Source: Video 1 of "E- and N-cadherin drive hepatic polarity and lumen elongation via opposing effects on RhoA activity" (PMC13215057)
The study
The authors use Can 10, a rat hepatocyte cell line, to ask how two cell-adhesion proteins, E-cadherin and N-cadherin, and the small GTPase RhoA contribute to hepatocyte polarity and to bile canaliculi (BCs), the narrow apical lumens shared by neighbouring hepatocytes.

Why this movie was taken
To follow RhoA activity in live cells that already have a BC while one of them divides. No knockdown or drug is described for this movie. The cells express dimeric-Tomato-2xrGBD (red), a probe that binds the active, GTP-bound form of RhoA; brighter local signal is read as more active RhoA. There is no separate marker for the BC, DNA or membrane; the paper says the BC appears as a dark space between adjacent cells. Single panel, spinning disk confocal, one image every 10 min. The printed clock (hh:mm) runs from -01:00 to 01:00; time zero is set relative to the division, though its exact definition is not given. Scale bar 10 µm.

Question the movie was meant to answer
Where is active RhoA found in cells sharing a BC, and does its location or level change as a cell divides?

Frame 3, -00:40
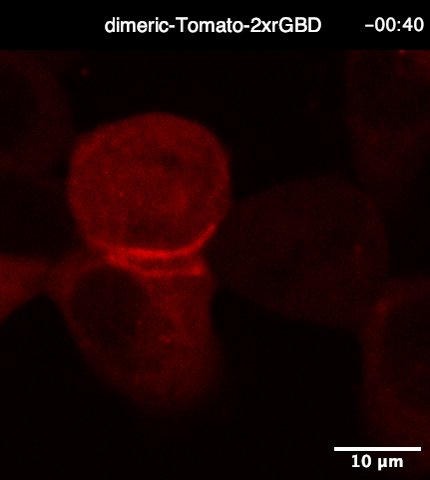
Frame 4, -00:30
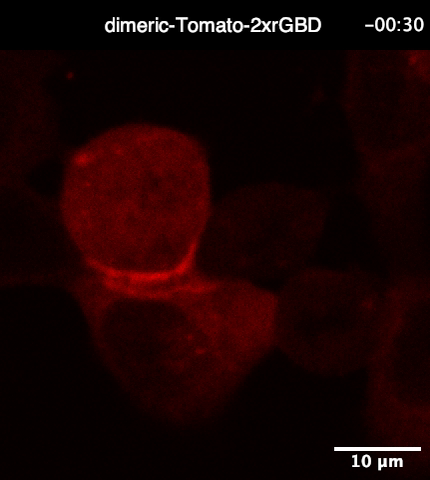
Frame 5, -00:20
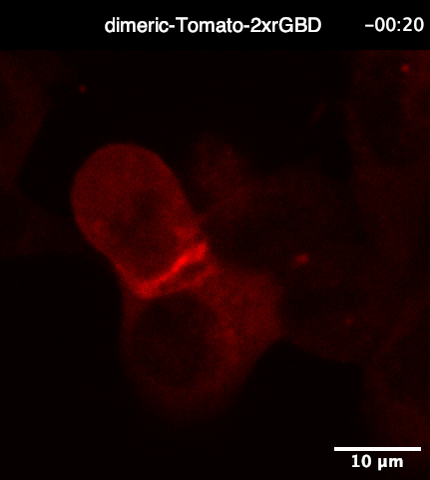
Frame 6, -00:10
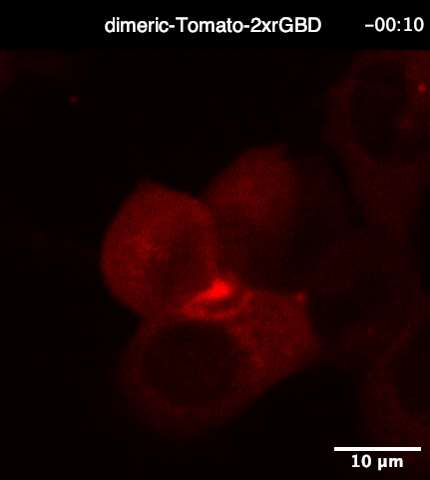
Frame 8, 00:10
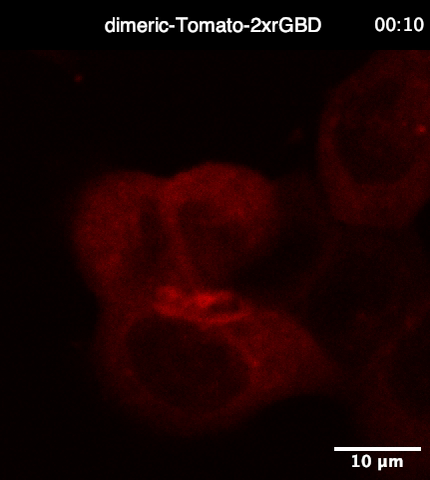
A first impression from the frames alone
Division probably ends at the canaliculus: an intense active-RhoA focus forms at the lumen side while the furrow notch lies on the free side. Frames: the band brightens toward the emerging sister at -00:20. At -00:10 it becomes a focus about 2-3 µm across where the two sisters and the interphase partner meet, and by 00:00 the focus has largely faded. The only visible notch in the sisters' outline is on the opposite, free surface. Established: several polarized epithelia furrow from basal to apical, leaving the ring or midbody near the apical junctions. Inference: the ring closes onto the existing canalicular RhoA pool, so the lumen need not be cut open. A three-cell junction under tension, or a hidden furrow on the canalicular side, could look similar.

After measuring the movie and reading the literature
Cell division closes against the shared bile channel
In one filmed liver cell that shares a tiny bile channel, a bright spot of active RhoA appears where its two daughters meet the channel while the gap between them opens from the opposite side; the source paper already reports this spot and proposes the one-sided pinch.

Two tests this claim needs are missing: a ring or midbody marker, and fast 3D membrane imaging. What follows is a 2D reading of one division, checked against one other control division.

A hepatocyte sharing a bile canaliculus with a resting neighbour divides. Active RhoA forms a band along the canaliculus, brightens at -00:20, and gathers at -00:10 into a focus of about 3.8 by 2.0 µm where both sisters and the partner meet. The ratio to cytoplasm is at least 4.4, with 100 clipped pixels, and falls to 3.1 by 00:00. At -00:20 a gap between the sisters runs in from the free surface and stops about 3-4 µm short of the band, leaving them joined only on the canalicular side in that plane. Afterwards the notch stays on the free side, and the boundary is low until its last 2-3 µm. The observation holds.

Several measurements cut against the reading. A spot of ratio 4.9 returns at 00:40. The notch becomes shallower after -00:10, and the outline test was confused by dim nuclei and neighbours. The Video 3 control repeats the layout but not the -00:10 pulse. So layout is 2 of 2 control divisions and pulse is 1 of 2. In the knockdown panel the midbody-like punctum lies about 10-14 µm from the canaliculus, and the paper finds the control midbody dimmer than the canaliculus. The focus is therefore probably belt plus ring or midbody.

I put mainly basal-to-canalicular closure at about 75% and a ring or midbody contribution at about 65%. A belt alone is about 30%. Cause and sparing of the lumen are untested, and I do not extend this to all hepatocyte divisions: only somewhat over half of control divisions share the canaliculus symmetrically (Fig. S5M).

The source paper already has it. The text calls the -10 punctum the likely midbody, Fig. 5B shows this cell and Fig. 5C plots a mean peak at -10 in 37 cells. Fig. 6H shows RhoA at the basal furrow. The text reports midbodies near the canaliculus in parallel divisions, and Fig. 10B with the Discussion proposes furrowing biased toward it. The nearest independent paper opened, PMC6983721, states the general epithelial rule. What remains is small: text and figure disagree by one frame on when the midbody spot appears. The finding is real, ordinary for polarized epithelia, and already published.

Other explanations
1. Junctional RhoA belt alone, brightened or compressed at the three-cell junction, with ring or midbody elsewhere: about 30%. For: equal or brighter spot at 00:40, persistent BC spots in the Video 3 control, BC brighter than midbody at time 0 in Fig. 7E. Against: sharp change at cytokinesis here; mean apical signal peaks at -10 in n=37 cells (Fig. 5C), although that plot measures the BC region and would also fit a belt. This rival concerns what the focus is, not where the furrow closes.
2. Midbody formed away from the BC and was pulled in: about 10%. The paper describes it for oblique divisions. Against: at -00:20 the cells are already joined only on the BC side in this plane.
3. Hidden ingression from the BC side or out of plane: about 15%. No BC-side cleft between sisters was seen, but bright signal, dim neighbours and one displayed plane could hide it.
4. Display or focus artefact: under 5%. Cytoplasm is stable; Fig. 5B shows the focus in the SUM projection too.
Rivals 2 and 3 compete on geometry and rival 1 on identity, so the numbers do not sum to 100%.

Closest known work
PMC13215057 (source, opened): same cell, focus and reading, plus the model of furrowing biased to the BC; it calls this common to epithelial planar divisions, citing Fleming 2007, Jinguji and Ishikawa 1992, Maddox 2007, Thieleke-Matos 2017 and Wang 2014. Left as new: only a 2D description of the -00:20 gap and the 00:40 re-brightening.
PMC6983721 (C. elegans, opened), nearest independent paper: says furrows in polarized epithelia constrict to the apical surface and position the midbody there; measures asymmetric early furrows. Differs: no hepatocytes, no RhoA probe at a canaliculus.
PMC3866089 (HepG2 and other hepatocytic cells, opened): furrow often misses the apical domain, one daughter inherits it in over 75%. Differs: both sisters touch the BC here.
PMC5715026 (IFT88, kidney cells, opened): asymmetric ingression after depletion, linked to misplaced lumens. Differs in cause and outcome.
PMC12013513 (search abstract only): anillin and unilateral furrowing in the worm zygote.
Wang 2014 and Fleming 2007 not opened: searches did not return Wang; PMC3957531 (Fleming) and a guessed id for Wang were not in the open collection.

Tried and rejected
Global exposure or bleaching: rejected, cytoplasm stable. Focus as a unique event: rejected, comparable spot at 00:40. A -10 pulse in the Video 3 control: not found; peak/cell 3.0 at -20, 2.8 at -10, 2.5 at 0, about 3.1 at 00:20-00:40, with some clipping. Automatic notch depth as a measure of ingression: unreliable, it counts dim nuclei as outside and gives a shrinking notch after -00:10. For the Video 3 control the same test marks a free-side concavity near (72,103-113) in frames 7-13 but is also contaminated, so I use it only as rough support. Knockdown punctum-to-BC distance: 29-41 px, about 10-14 µm at 3.0 px/µm, in 7 of 7 frames, but the spot picked in frames 9-10 may be a different one. Two-sided ingression: not measurable without a membrane marker.

